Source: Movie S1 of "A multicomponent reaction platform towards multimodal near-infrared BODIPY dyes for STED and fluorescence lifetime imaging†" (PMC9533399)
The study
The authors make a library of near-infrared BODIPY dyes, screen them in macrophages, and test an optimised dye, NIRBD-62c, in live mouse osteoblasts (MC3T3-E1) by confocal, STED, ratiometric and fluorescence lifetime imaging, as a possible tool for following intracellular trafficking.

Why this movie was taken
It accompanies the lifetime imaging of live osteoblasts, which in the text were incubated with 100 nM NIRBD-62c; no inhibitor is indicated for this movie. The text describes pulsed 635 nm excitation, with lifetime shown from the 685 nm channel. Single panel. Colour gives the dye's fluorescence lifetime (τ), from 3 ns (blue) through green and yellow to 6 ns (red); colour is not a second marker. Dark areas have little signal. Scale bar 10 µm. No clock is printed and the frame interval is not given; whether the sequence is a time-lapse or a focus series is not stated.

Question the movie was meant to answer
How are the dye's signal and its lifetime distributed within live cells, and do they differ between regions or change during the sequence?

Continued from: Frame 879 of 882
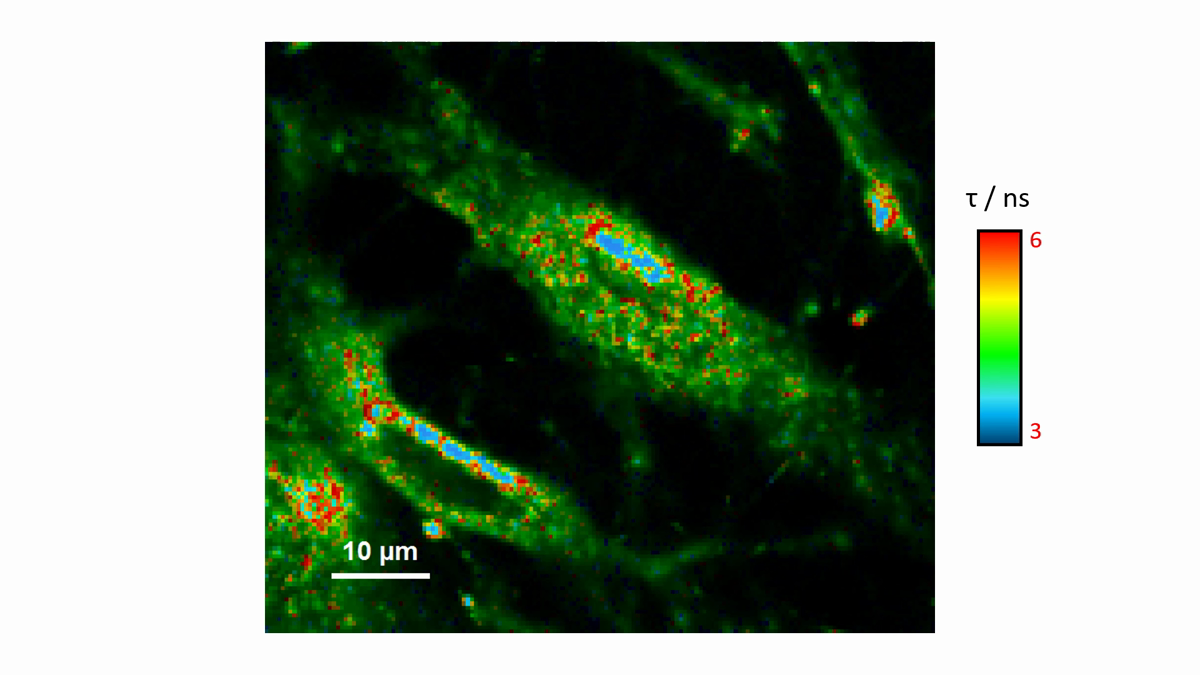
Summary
Live osteoblasts hold NIRBD-62c unevenly. Most cytoplasm reads about 4.1 ns, and dye-rich patches read 3 ns or less, two of them beside dim ovals that are probably nuclei. No clock is given, so times are frame numbers; the movie contains 58 separate images, each held for about 15 frames.

The patches keep their positions, as an anchored membrane compartment such as Golgi or endolysosomes would, but no marker identifies them. They shrink throughout: the central patch by about 60%, the narrow cell's by about 75%, and the lower strip by about 40%, breaking into beads from about 480. Displayed brightness across the starting cell area falls steadily by about 40%. The fall is not uniform: outer cytoplasm and processes lose about half to two-thirds, while the central cell's body holds its brightness and its dim oval fills in. Uniform bleaching cannot explain that. A focus shift or cells drawing in could, perhaps with bleaching or dye loss added.

Meanwhile, the neighbouring osteoblast's tip loses its fork (1–221), extends and withdraws a prong (221–451), and ends compact (879), probably through actin and adhesion turnover. A thin thread from the narrow cell appears near 651, reaches the central cell's edge and swings away by 715. Small bodies drift through the gaps, especially after 451.

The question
The movie answers this partly. Signal and displayed lifetime clearly differ between regions in every image: patches near 3 ns, margins and bright cytoplasm rich in near-6 ns pixels, dimmer cytoplasm and processes near 4.1 ns. Lifetime also changes locally. Pixels leaving a patch usually become long-lived, and long-lived pixels become mid-range as they dim. There is no sign of a cell-wide shift: median cytoplasmic lifetime stays near 4.1 ns, and at matched brightness the spread of values is similar early and late.

Displayed lifetime therefore follows brightness in steps: dim mid-range, intermediate often long, brightest short. The paper's other movie, of a different field, shows the same pattern more weakly. Crowding could shorten lifetime, as for BODIPY in lipid bilayers (PMC11427787), and a favourable membrane could make dye both brighter and longer-lived. But much of each patch interior shows one flat, apparently clipped value, so pile-up, fitting or display limits are also possible. The movie cannot separate these, identify organelles or give rates.

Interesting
1. The short-lifetime patches lie along one side of a dim oval in the central and lower cells. They could be polarised Golgi or endolysosomal clusters. I am fairly sure of the arrangement, but not of the identity. Co-imaging Golgi, lysosome and nuclear markers, at several dye doses and laser powers, would test identity and the brightness effect.

2. Outer cytoplasm and thin processes fade while the central cell body stays bright and its oval fills in (1 to 879). The cells may be drawing in, possibly under light stress, or the focal plane may have moved. I am confident of the pattern but not of the cause. A membrane marker, z-stacks and unexposed control cells would distinguish these.

3. Small dye-bearing bodies cross the gaps. One slides along the central cell's edge, floats off and returns as a dim blur (about 651–805), and another tumbles as a 4 µm rod (791–879). They behave like free particles: released vesicles, debris or, for the rod, a bacterium. Release is a low-confidence reading. Faster volumetric imaging, a vesicle marker, a DNA stain and cell-free dye controls would help.

